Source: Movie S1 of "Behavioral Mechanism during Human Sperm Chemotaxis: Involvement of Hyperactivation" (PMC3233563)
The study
The authors ask whether hyperactivation, a vigorous type of sperm motility with large side-to-side head movements, has a role in chemotaxis. They analyse sperm tracks in spatial gradients of the attractant progesterone, and film single cells given a sudden rise in progesterone.

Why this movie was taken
It is a single-cell experiment. Sperm from healthy donors swim in a 50 µm deep chamber at 37°C with 500 nM caged progesterone. One UV flash of about 60 ms, at 5 s (about frame 150 if the file keeps the recorded rate), is expected to release about 50 nM progesterone. No fluorescent marker is described; the sperm appear bright on a dark background, lit by 2 ms white LED pulses. One panel, 20x objective, recorded at 30 frames/s; 401 frames would be about 13 s. No printed clock or scale bar.

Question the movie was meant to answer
Does the swimming of individual sperm change after progesterone is released, and if so, how and when?

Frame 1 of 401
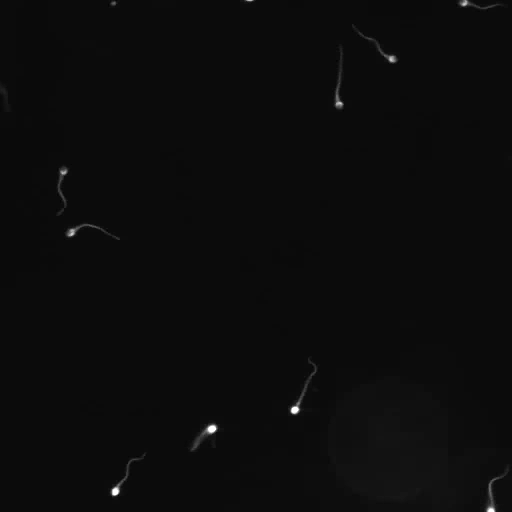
These human sperm are self-propelled cells awaiting a chemical signal. Each has a head carrying the condensed nucleus and acrosome, a midpiece packed with mitochondria, and a long flagellum in which dynein motors slide microtubules against each other to send bends toward the tip. Other work shows that progesterone, secreted by the cumulus cells around the egg, acts within a fraction of a second to a few seconds: it opens CatSper, the flagellar calcium channel, and the calcium entering makes the beat larger and more asymmetric. A strong shift of this kind is hyperactivation, which swings the head widely. The flash will raise progesterone nearly everywhere at once, so it tests how a cell responds to a rise in time, without a spatial gradient to follow.

Before the flash, the progesterone is still caged, so this is the baseline. About ten sperm lie well apart, pointing in different directions, so contacts should be rare. Most flagella carry shallow to moderate bends, and a few curve sharply only toward the tip, shapes that fit ordinary progressive beating caught at different phases. One cell's blurred tail probably lies out of focus. A single frame cannot show speed, head swing or even which cells are motile, so each sperm's later track must be compared with its own pre-flash swimming.

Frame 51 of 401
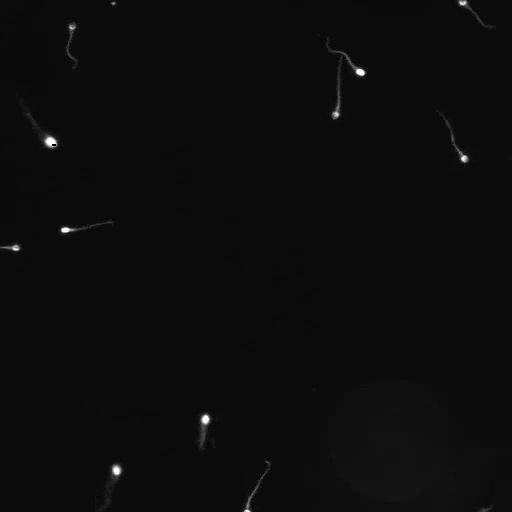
The sperm separate into two behaviours before any progesterone is released. At least four swim progressively along nearly straight or gently curving paths, covering roughly two flagellar lengths or more in about 1.7 s, while their flagella change shape between samples and bend most toward the tip. Their heads show no wide swings, so the beat is probably nearly symmetric, as expected while CatSper lacks a strong stimulus.

Several others hardly advance. One stays curved to the same side until its tail straightens at the end, another slowly pivots about its head, and a third lets its tail swing while its head stays put. These are probably stuck to glass or weakly motile, so they would be poor reporters of a speed change.

Contact was not as negligible as I suggested. A near-stationary sperm holds its tail almost straight until a swimmer's head reaches the tail tip at about 1.2 s; about 0.2 s later the tail starts to bend and the cell begins to move off. The touch may have freed it from the glass or started its beat, though the timing could be chance. Sperm can therefore restart without progesterone. Swimmers also enter and leave the field, limiting which cells can be followed through the flash.

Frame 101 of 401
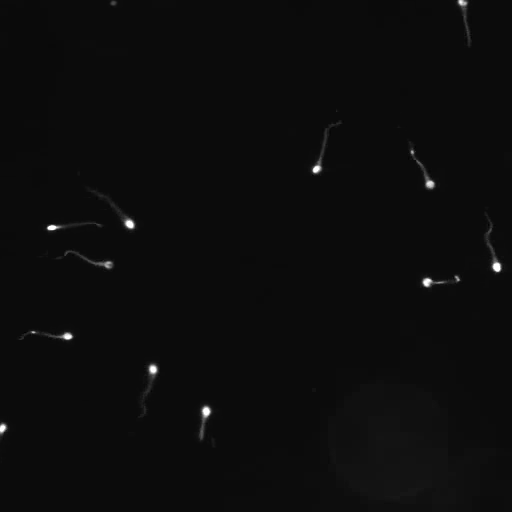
The sperm keep swimming progressively as the flash approaches, giving a steady baseline before progesterone is released. At least five cross the field along straight or gently curved paths, with fairly even advances, no abrupt turns and no wide head swings. The fastest cover two to two and a half flagellar lengths in 1.7 s. Bends are still deepest toward the flagellar tip, consistent with dynein-driven waves that stay nearly symmetric near the head, probably because flagellar calcium is low.

The upper central sperm that began beating when a neighbour touched its tail keeps beating after that neighbour swims away, at about half the others' speed or less. It is therefore a slow, intermittent swimmer rather than a cell that was merely pushed. One upper sperm still swings its tail while its head stays put, as if tethered.

Several cells on one side blur and sharpen together, swimmers and near-stationary cells alike, so this is probably refocusing rather than a motility change. New swimmers have entered, giving more candidates to follow through the flash.

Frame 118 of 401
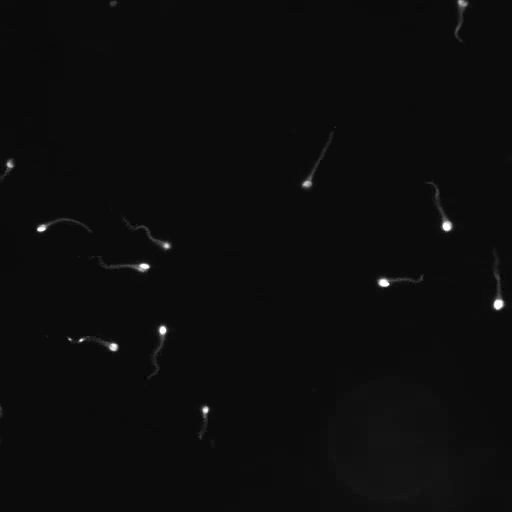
The sperm are still in baseline, about a second before the flash is due. Seven swimmers each advance roughly two-thirds to nearly one flagellar length in 0.57 s, with little change of heading. In one, the flagellum bends first to one side and then the other while the head keeps its course, so even fairly deep bends drive progressive swimming if they alternate.

These swimmers probably beat in three dimensions and roll: their flattened heads repeatedly change brightness and outline, and short stretches of tail brighten as if seen end-on, though focus could contribute. Rolling would average out a small beat asymmetry and keep the path straight.

One sperm on the left advances briefly, then stalls with its tail arched to the same side for about 0.4 s. Whether it is stuck, weak or spontaneously asymmetric is unclear, but progesterone is still caged, so an arched tail alone cannot count as a response. The short-tailed lower sperm remains in place, and the upper one still swings its tail around a fixed head.

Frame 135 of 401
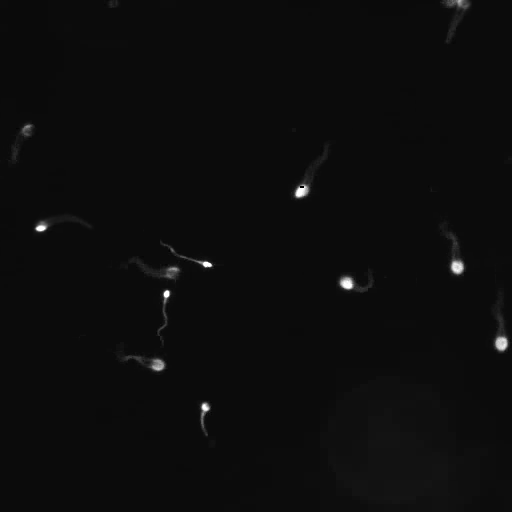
The sperm are still unstimulated, about half a second before the flash is due, and their progressive swimming holds. Seven swimmers each cover about 0.6 to 0.9 of a flagellar length in 0.57 s, keeping their headings; a slower swimmer covers about half.

The most informative cell is the right-hand swimmer crossing toward the center. Its flagellum throws deep bends alternately to both sides, ending in a J, and its head shifts sideways once by about half a head width, yet its course stays straight. Deep bends that reverse therefore occur without progesterone, so a response must show as sustained asymmetry, wider head swings or turning.

Neighboring heads brighten at different moments, which supports rolling over a shared focus change. The arched sperm on the left has stayed put with its tail curved to the same side, now for about a second, so it is probably stuck or weak. The upper central sperm, its head flickering, barely advances and would also be a poor reporter.

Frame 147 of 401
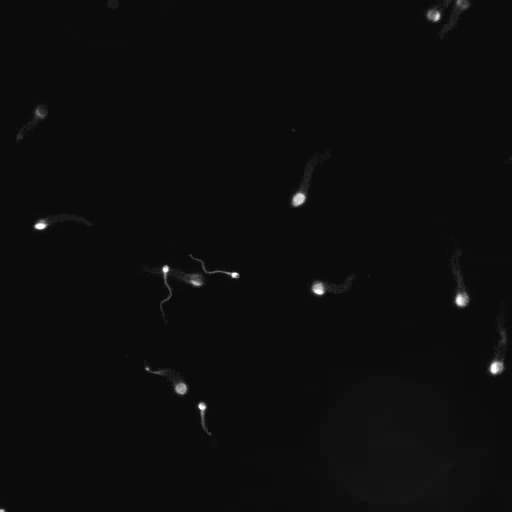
The sperm keep their baseline swimming to within about 0.1 s of the time the flash is due, and no uncaging light has appeared, so progesterone is still caged. Most swimmers advance roughly half a flagellar length in 0.4 s in small, regular steps, with headings held and heads shifting only slightly sideways. The right-hand swimmer passes from a hooked tail through nearly straight shapes to a shallower bend while its course holds, so its dynein-driven beat still seems balanced overall, as expected with CatSper only weakly active.

The upward swimmer crosses the tail of a blurred neighbor without either being deflected; their different focus suggests they pass at different depths in the 50 µm chamber. Apparent overlap therefore need not mean contact, even in projection onto the same spot.

A newcomer enters at the upper right beside a sperm whose tail swings around a nearly fixed head. The upper central cell creeps forward, and the arched cell remains in place, still curved to the same side.

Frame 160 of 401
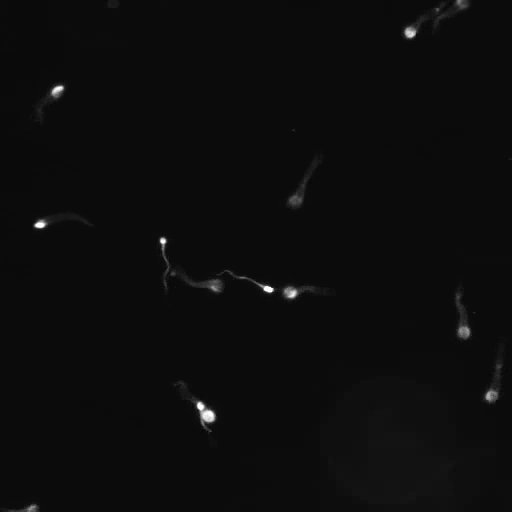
The sperm are still in baseline: the cell-free medium shows no uncaging light, although the scheduled time passed about 0.3 s ago, so the flash is probably late and progesterone still caged. As that predicts, no cell changes its swimming. Most swimmers advance about half a flagellar length in 0.43 s along their earlier headings, without wide head swings. The swimmer that threw deep bends earlier still curves its tail to one side and then the other, ending nearly straight, so its beat shows no sustained asymmetry.

A flash too weak to see, or one whose light the camera blocked, cannot be excluded, in which case the unchanged beat would mean that calcium had not yet altered dynein activity.

The lower swimmer passes the stationary short-tailed sperm without deflecting either, again suggesting different depths. Two central swimmers now approach head to head, so a turn there could reflect contact.

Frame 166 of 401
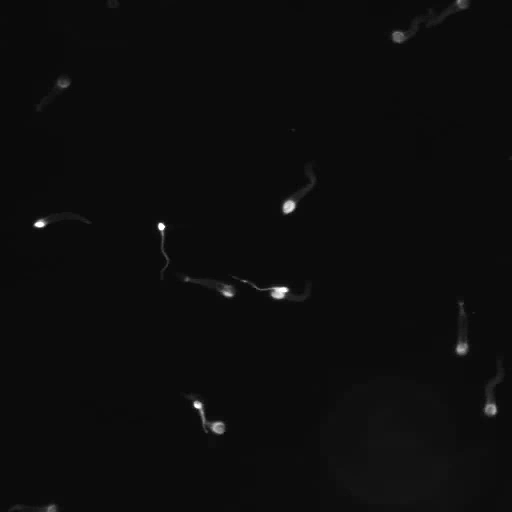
The sperm still swim progressively, and the medium has still shown no uncaging light about half a second after the scheduled time, so this is probably more baseline with progesterone caged. Most swimmers advance roughly a quarter to a third of a flagellar length in 0.2 s, much as before, and they hold their headings without wide head swings.

The two central swimmers meet, and their heads slide alongside each other at nearly unchanged pace. One is sharp and the other blurred, so they are probably at different depths, although a light brush cannot be excluded. The leftward one's tail hooks to the same side twice, about 0.1 s apart, but straightens between. That is too brief to count as sustained asymmetry, and it used similar hooks earlier.

The upper central sperm brightens at its head twice at a similar interval, consistent with periodic rolling, and its tail still bends from side to side as it creeps forward. The arched cell is unchanged, and the lower swimmer moves on from the near-stationary short-tailed sperm.

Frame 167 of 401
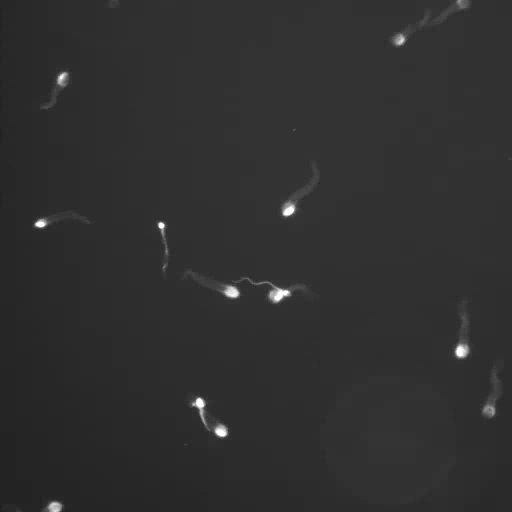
The sperm are probably receiving their progesterone step only now. The whole field lights up in this frame, cell-free medium included, as expected when the UV flash opens the cages, although the glow reports light and not how much hormone was freed. The flash therefore comes at about 5.5 s, half a second later than planned, and everything before it is baseline.

The cells have not yet responded. In 33 ms, the swimmers take small steps along their old headings, and their tails change shape by ordinary amounts. Even if CatSper is starting to open, calcium has had almost no time to alter the dynein-driven beat. The brighter heads partly reflect the extra light, so they signify neither calcium entry nor an acrosome reaction.

The two central swimmers still overlap at the head, so a turn by either soon could reflect contact.

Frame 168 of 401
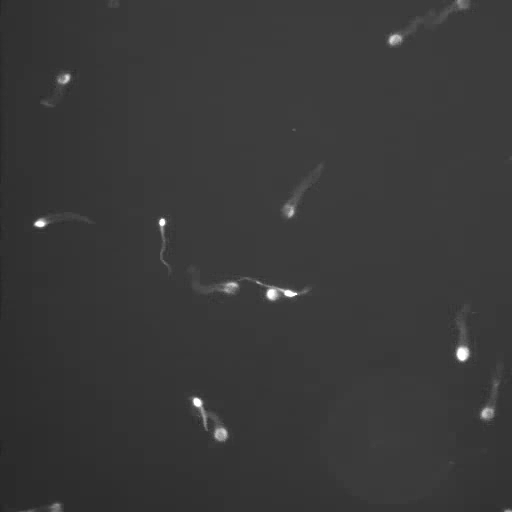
The sperm are still receiving the uncaging light, so progesterone is probably still being released. The cell-free medium glows more strongly than one frame ago, which fits a pulse of about 60 ms that began partway through the previous frame.

No cell shows a response yet. Over 33 ms the swimmers take their usual small steps along their old headings. The rightward-facing swimmer left of center shifts its head sideways by about a third of its width as its tail goes from nearly straight to hooked, but both changes fall within the baseline range. Calcium entering through CatSper has probably had too little time to alter the dynein-driven beat.

The upper central head dims while the field brightens, so its orientation or focus must have changed, consistent with rolling. The two central swimmers' heads now separate with their courses kept, so their encounter did not visibly deflect either.

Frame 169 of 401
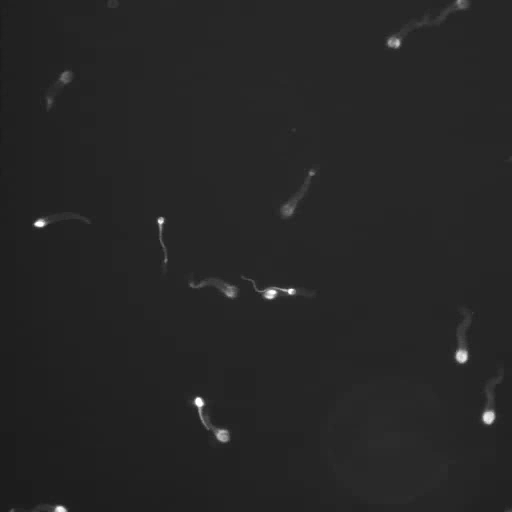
The sperm are probably receiving the last of the uncaging light: the glow in the medium has dropped but is still more than half its peak, so the UV pulse reaches into this third frame and is likely ending. The freed hormone should remain around the cells, so the light is brief but the stimulus is sustained.

No sperm has clearly responded less than 0.1 s after the flash began. Most swimmers take their usual small steps along their old headings. The rightward-facing swimmer left of center shifts its head sideways by about a quarter of its width as its hooked tail becomes S-shaped. The sharp central swimmer, moving clear of its neighbor, throws a deep bend in the outer half of its tail while keeping its course. Both changes resemble baseline beating, so any calcium entering through CatSper has not visibly altered the waveform.

The lower right head brightens as the field dims, again consistent with rolling.

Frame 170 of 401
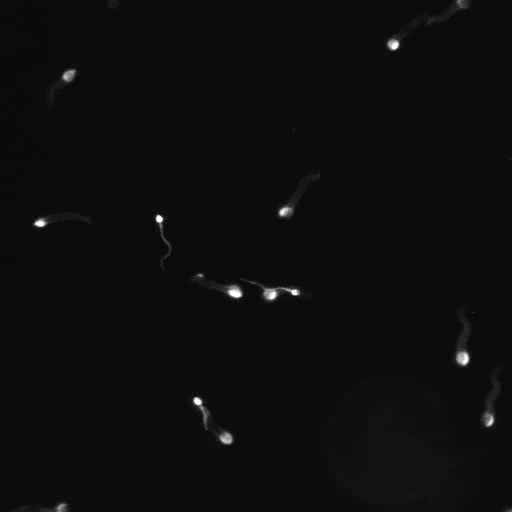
The sperm now face progesterone with the uncaging light off: the cell-free medium has fallen back to near its pre-flash darkness. The light touched three frames, which a roughly 60 ms pulse can do if it only partly overlaps the first or last. Any change from here on arises in the presence of freed hormone.

The cells still swim as in baseline about 0.1 s after the flash began. The upward swimmer left of center passes from a nearly straight tail to an S-shaped one, and the sharp central swimmer's deep bend flattens, as both keep their courses. These look like ordinary phases of the dynein-driven beat, so CatSper may already be admitting calcium, but no waveform change shows it.

The heads of the rightward-facing and upper central sperm brighten although the extra light has gone, consistent with rolling or focus rather than a progesterone effect.

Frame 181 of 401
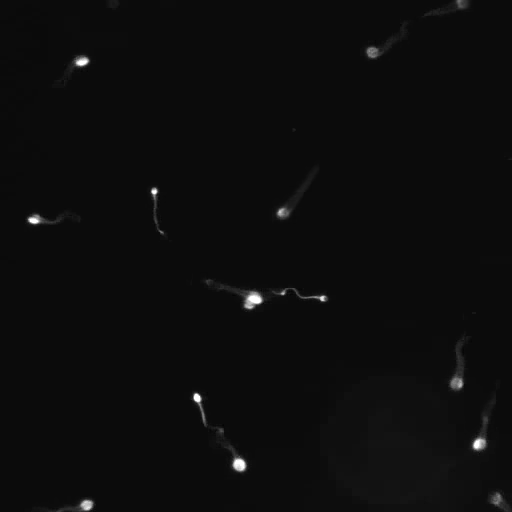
The sperm have now had roughly 0.4 s of freed progesterone. Swimmers still cover about a third to half a flagellar length in 0.37 s, hold their headings and show no wide head swings, but the two weakest cells change in opposite ways.

The upper central sperm, which had been creeping forward with a bending tail, straightens its tail about 0.1 to 0.15 s after the flash began and then holds it still. The arched sperm on the left keeps its arch until about 0.4 s, then takes an S shape within two frames as its head moves slightly forward. Calcium entering through CatSper could have restarted the arched cell's beat, but both cells had stopped or started without progesterone earlier, and the central one was already slowing. Chance, the light itself or a hold on the glass are equally possible.

The sharp central swimmer goes from shallow waves to a tight bend in the outer half of its tail, yet advances steadily. Such bends occurred before the flash, so only their persistence would indicate a calcium-driven shift. Behind it, two blurred sperm now overlap at the head, so contact could confound later turns.

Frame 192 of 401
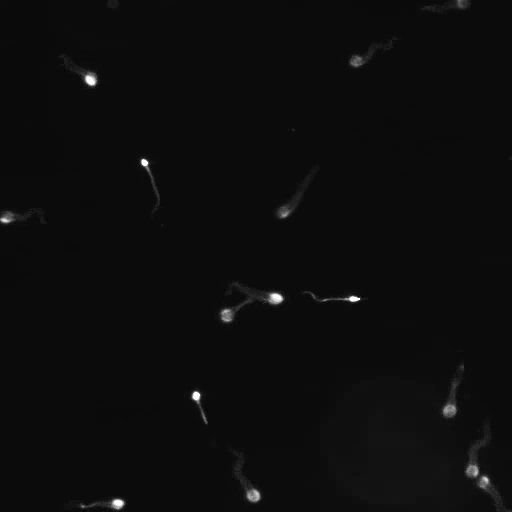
The first strong candidate for a progesterone response appears in the upper-left sperm, about 0.5 to 0.7 s after the flash began. Its tail curls tightly beside the head, the head draws back by roughly a head length, and the flagellum reopens on a new axis. The cell then moves toward the lower right, turned by about a right angle. Calcium entering through CatSper could produce such a one-sided bend by making dynein activity asymmetric, and no free swimmer turned this sharply in the baseline. One turn could still be spontaneous or a brush with the glass, so repetition matters.

The formerly arched sperm now beats with waves to both sides and reaches the left edge at about the pace of the other swimmers, so its restart was real, whatever triggered it. The upper central sperm stays in place with its tail straight.

Most other sperm keep swimming progressively, covering about half a flagellar length in 0.37 s. The sharp central swimmer's tight bend did not persist: its tail passes through shallow waves and nearly straight shapes, and its course holds. The two blurred central cells slide apart in opposite directions. If the upper-left turn is a response, onset varies among cells.

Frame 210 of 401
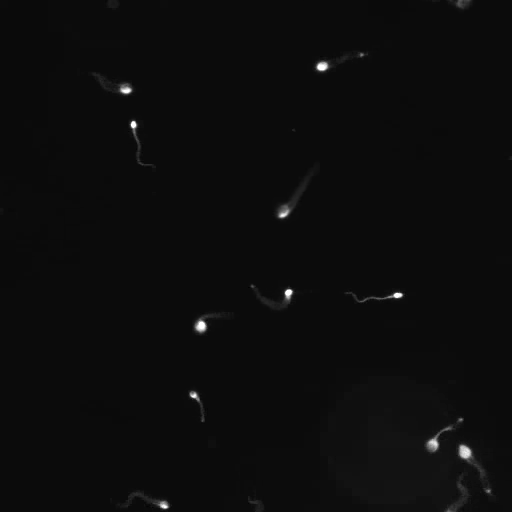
Two more sperm now show strong one-sided bending about 1.2 to 1.4 s after the flash began, which makes a progesterone response more likely than when only one cell had turned. The lower-right swimmer advances steadily until its flagellum hooks deeply from near the head; its head jerks sideways by about a head width, points nearly at right angles to its course, then swings partway back. At almost the same time, the blurred central swimmer stalls, and its flagellum arches from close to the head, turning the head sharply upward. Bends so near the head suggest that calcium entering through CatSper is making dynein activity asymmetric, as in hyperactivation, although neither cell has yet repeated the movement.

The leftward central swimmer changes more quietly: from about 1 s it slows to roughly half its baseline pace, and its tail looks short, so it may be tilting out of the plane. It had just overlapped a neighbor's head, so contact is possible.

The upper-left sperm settles into progressive swimming on its new heading, so its turn looks transient. The sharp rightward and upward swimmers still alternate bends and cover nearly a flagellar length in 0.6 s, so responses differ between cells. No contact is visible at the two strong bends, but depth remains unknown.

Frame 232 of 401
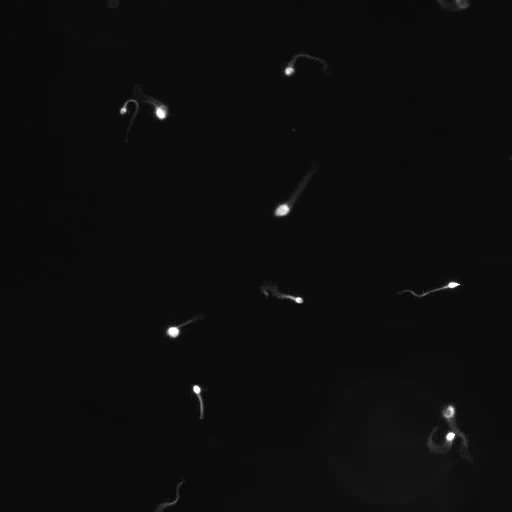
Strong one-sided bending spreads to more sperm about 1.5 to 2.2 s after the flash began, strengthening the case for a progesterone response. The lower-left swimmer curls its tail into a tight loop and turns back and out of the field within about 0.25 s, with no neighbor nearby. The upward swimmer, still progressive at my last note, turns by more than a right angle and holds a hook near its head, but just after its head passed another sperm's, so a brush is possible. In the last frames the swimmer that entered at the upper right arches its tail and swings its head off course.

Two cells already bent continue. The lower-right sperm folds its tail back along its head as a neighbor draws level, turns around, then keeps a C-shaped tail, hardly advancing. The central sperm repeats its deep bending, first to the opposite side and then back; its head swings widely while it gains little ground, then its tail trails again. Such beating resembles transient hyperactivation, probably driven by calcium entering through CatSper.

The leftward swimmer stays slow. The sharp rightward swimmer and the lower-right sperm's upward neighbor stay progressive, so not every cell has responded.

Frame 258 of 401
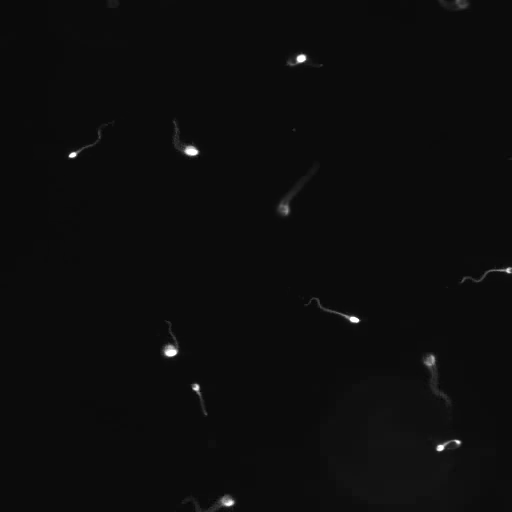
The progesterone response now looks transient in some sperm and prolonged in others, about 2.2 to 3.0 s after the flash began. The former upward swimmer releases its hook within about 0.2 s and covers roughly a flagellar length along its reversed heading. The central sperm also advances about that far, with a trailing tail and bends mainly toward the tip. A sperm re-enters at the bottom where the looping swimmer left, and swims rightward at ordinary pace; it is probably the same cell, turned again. These beats are again nearly symmetric, probably because calcium near the dynein motors is falling as pumps clear it or CatSper activity declines, although freed progesterone should remain.

Three cells do not recover. The swimmer from the upper right, progressive until about 2.1 s, draws its head toward its arched tail within about 0.13 s, then stays folded in place. The lower-right sperm keeps its flagellum folded into a loop for about 0.7 s and barely moves while its neighbor swims away. The leftward swimmer, now heading downward, advances at less than half its baseline pace as its short-looking tail kinks from side to side. Sustained high calcium would explain these, but so would attachment to or tilting against the glass.

The sharp rightward swimmer reaches the field edge without an obvious response, and the short-tailed cell is unchanged.

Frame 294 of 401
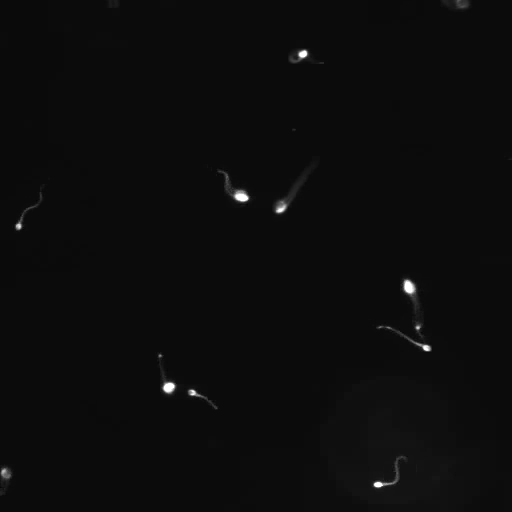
The lower-right sperm now leaves its fold, so its progesterone response is not permanent, about 3.0 to 4.2 s after the flash began. It holds its loop for roughly another 0.35 s, opens its flagellum within about 0.1 s, then covers about a flagellar length in 0.8 s. It was therefore not permanently stuck, although a temporary hold on the glass remains possible. Its dynein activity may be rebalancing as flagellar calcium falls, but its tail again takes a deep bend at the end of this interval, so recovery is incomplete.

Most other free sperm swim progressively, with trailing tails, held headings and no wide head swings. The sharp sperm near the center passes close to a blurred upward swimmer without either turning, again suggesting different depths.

The former leftward swimmer, one of the faster cells before the flash, still advances at less than half that pace, and its short-looking tail bends strongly to both sides. This could be a prolonged progesterone effect, or a cell tilted out of the plane, which would shorten both its tail and its visible path. The upper sperm stays folded in place, so prolonged calcium elevation and attachment remain indistinguishable there.

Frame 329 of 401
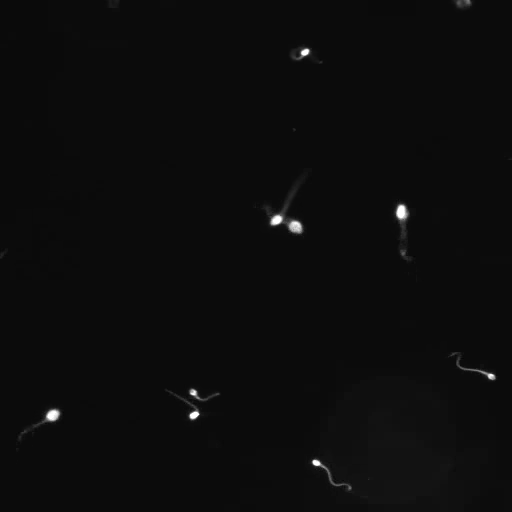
Strong bending returns in one sperm about 4.2 to 5.4 s after the flash began, while most free swimmers stay progressive. The lower-right cell that had opened its fold throws its tail into a C, then a tight U, then a hook to the opposite side; its head swings widely and its course veers from downward to upward at below its baseline pace. These repeated deep bends are the most hyperactivation-like beating so far. Renewed calcium entry or release could drive them: in other work about a fifth of donor sperm show calcium oscillations after a much higher progesterone dose (PMC5972555). Calcium is not measured here.

The upward swimmer on the right and the recovered central sperm hold their headings, the former covering more than a flagellar length. Where such cells had responded, calcium near the dyneins has probably returned closer to baseline, or they have become less sensitive.

The upper-left sperm that turned first slides past the upper central sperm, their heads overlapping for about half a second, and continues at its usual pace without turning; the central one stays nearly in place. The slow former leftward swimmer skirts the short-tailed sperm, whose tail curves to a new side as the swimmer nears, so contact or flow could explain that bend. The upper sperm stays folded, increasingly suggesting attachment or lasting stiffness.

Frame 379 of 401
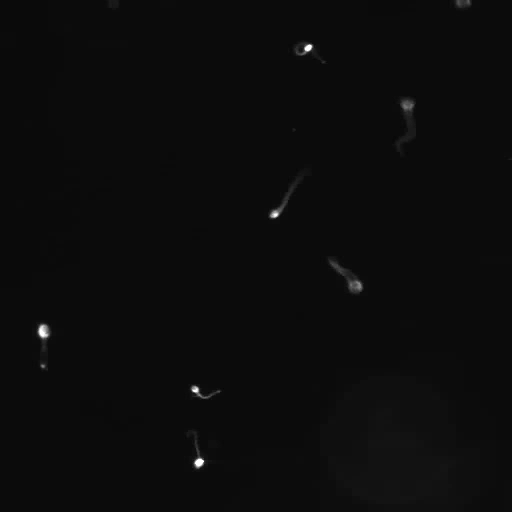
Between about 5.4 and 7.1 s after the flash began, the last repeated bends fade and most free sperm swim progressively. The former lower-right sperm, now at the bottom, makes one more C-shaped bend within the first 0.2 s, then straightens into a trailing beat, regains its baseline pace, veers downward and leaves. Its beat has therefore probably become nearly symmetric again as calcium near the dyneins fell, although freed progesterone should persist. The upward swimmer on the right, which has shown no obvious response at any time, holds its heading and covers about two flagellar lengths, an ordinary baseline pace.

Milder changes still occur. The lower-left newcomer turns by roughly 60° and briefly slows to about half as its tail crosses sides and its head shifts about a head width, then swims straight upward; this could be a late, weak response or spontaneous steering. The former leftward swimmer remains slow, at about a third of its baseline pace, and its tail bends near the head to one side and then the other, so it has still not recovered.

The short-tailed sperm keeps its new curve after its neighbor departs, so a brief push alone is unlikely to maintain it. The upper sperm remains folded, and the upper central one stays in place with its tail nearly straight.

